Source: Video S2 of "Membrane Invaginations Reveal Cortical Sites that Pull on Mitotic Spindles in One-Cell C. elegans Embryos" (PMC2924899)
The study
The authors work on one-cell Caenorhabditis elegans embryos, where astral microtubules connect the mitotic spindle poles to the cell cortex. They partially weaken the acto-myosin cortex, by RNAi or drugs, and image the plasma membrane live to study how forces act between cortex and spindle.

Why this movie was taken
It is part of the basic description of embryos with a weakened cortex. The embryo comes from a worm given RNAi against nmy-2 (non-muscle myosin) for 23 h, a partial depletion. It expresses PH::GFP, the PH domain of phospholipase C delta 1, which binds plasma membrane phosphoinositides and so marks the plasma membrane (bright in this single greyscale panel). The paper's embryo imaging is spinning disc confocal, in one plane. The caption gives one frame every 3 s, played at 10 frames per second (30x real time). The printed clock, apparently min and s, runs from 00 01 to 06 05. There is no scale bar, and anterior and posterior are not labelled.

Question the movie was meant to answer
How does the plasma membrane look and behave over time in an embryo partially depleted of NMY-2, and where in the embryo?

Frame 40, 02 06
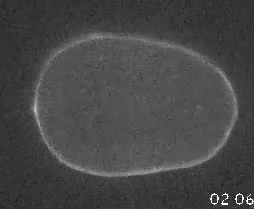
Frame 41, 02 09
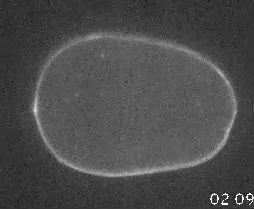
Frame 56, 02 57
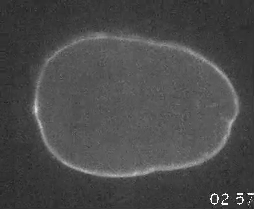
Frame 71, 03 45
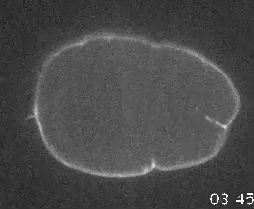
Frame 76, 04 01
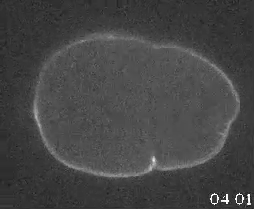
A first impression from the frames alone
A nearly stationary membrane focus lies close to where both tubules point. Seen: a faint PH::GFP spot recurs in almost the same place from 02 06, appears near the line of the tubule, becomes a streak nearly 3 µm long at 04 52 and then specks. Known: the posterior spindle pole lies in this general region in anaphase, and dynein gathers membranes at centrosomes. Inference: pulled-in plasma membrane may collect near the pole. One tension is that a posterior pole normally rocks sideways in anaphase whereas this spot hardly moves, so either rocking is weak here or the focus is not the pole. It also predates the first stalked tubule.

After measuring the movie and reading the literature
Membrane marker collects at the posterior spindle pole
In one worm egg with a weakened cortex, a faint spot of membrane marker appears where the rear spindle pole should lie, in line with the one long inward membrane tube; the source paper already describes such spots as marker accumulating on the centrosomes.

What could not be tested comes first: this movie has no centrosome or endosome marker, and no movie with cortical pulling removed genetically is available. The spot is seen; its identity and origin are inferred, from one embryo.

During the first division of the worm egg, motors at the cell surface pull on microtubules from the two spindle poles. With a weakened cortex, thin tubes of plasma membrane are drawn inward. The first reader noticed a faint, almost fixed spot of membrane marker inside the narrow end and suspected that pulled-in membrane collects near the pole.

The spot is real. Against 60 interior control windows it is never in the top three in frames 1-36, then in the top three in 57 of 57 frames from 40 to 96, where the best control manages 12. It barely moves until about frame 90, then stretches crosswise and drifts toward the posterior tip. On an assumed 50 µm egg it sits 15-16 µm behind the centre, where the paper's centrosome track in nmy-2(RNAi) levels off.

Pointing is supported for one of two tubules: the lower stalked tubule extrapolates to within about 4 px of the spot but stops 2-5 µm short; the upper streak usually misses by more than 3.5 px.

Both other movies show puncta in a similar place. Video S1 uses PAR-2::GFP, so it is not the same marker. In Video S3, spots behind the posterior dark zone are absent in 30 of 30 frames before cytochalasin D and present in 11 of 16 after it, but a mirror box at the anterior also holds spots in 8 of 16.

Against an exact match to the pole, the spot lies behind the darkest cytoplasm until frame 87, and no anterior counterpart was found. Its lack of rocking may reflect the damped late phase in Fig. 2A, but anaphase onset cannot be seen. It precedes the first visible posterior tubule; since most invaginations last under 2 s, earlier ones could be missed, yet endosomes arriving by themselves would also fit, as they cluster at centrosomes in this embryo even in nmy-2(RNAi).

The central finding is already in print. The Fig. 1 caption says PH::GFP accumulates on the centrosomes in all RNAi conditions and shows three invaginations pointing at such a spot. All remaining figures were viewed and none plots the spot over time. What is left is a minor time course from one embryo: observation confirmed, location well supported, membrane source untested.

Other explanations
1. Endosomes carried by dynein to the centrosome, independent of the tubules (about 0.35 as main source). For: early endosomes cluster at centrosomes in this zygote, also in nmy-2(RNAi) (PMC1876258); the spot precedes the first visible posterior tubule. Against: PH::GFP is said not to label internal membranes and invaginations lacked EEA-1, but that tested tubules, not the spot. Not separable here without an endosome marker.
2. A particle or granule unrelated to the pole (about 0.1). For: hardly moves, sits behind the dark zone. Against: late onset, on-axis pole position, transverse elongation, late drift, puncta in other embryos.
3. Out-of-plane tubules seen end-on (about 0.08 for the whole signal; plausible for single frames). For: transient streaks in frames 56-61. Against: 57 of 57 frames at one place when tubules last seconds.
4. Compression or noise (below 0.02). Against: control-window ranking in every frame.
5. Diffusible PH::GFP pooled in the yolk-free pole region (below 0.05). Against: that zone is darker than its surroundings and the signal is compact.

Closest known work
Nearest: PMC2924899 (source, opened): same marker, treatment and pole spot, already assigned to the centrosome; what is left as new is only a single-embryo time course. PMC1876258 (opened, passages): EEA-1 early endosomes run from cortex to centrosome at 1.3 µm/s and stay in a cluster, also in nmy-2(RNAi); different marker, no link to tubules. PMC5552355 (opened, passages): RAB-5 endosomes move to centrosomes dependent on dynactin, measured during centration, not anaphase. PMC4978527 (opened, passages): ascidian plasma-membrane invagination that associates with a centriole; different organism, interphase.

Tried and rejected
Noise or compression: rejected by ranking in every frame. A matching anterior focus: a weak particle near (94,96) moves left to (71,93) by frame 45 and is lost; it ends too near the anterior tip to be confidently the anterior pole, so no anterior counterpart is claimed. Locating the pole from cytoplasmic darkness: broad zone at x about 180-185 until frame 87, then about 197, too coarse, affected by a left-right background step, and it does not coincide with the spot for most of the movie. The bright anterior spot at about (103,59) was not analysed further. Nocodazole loss in Video S3 was not used as a clean control, and the S3 posterior box was chosen after viewing. Tests that cannot be run here: centrosome marker, endosome marker, gpr-1/2 or dynein depletion (no such movie).

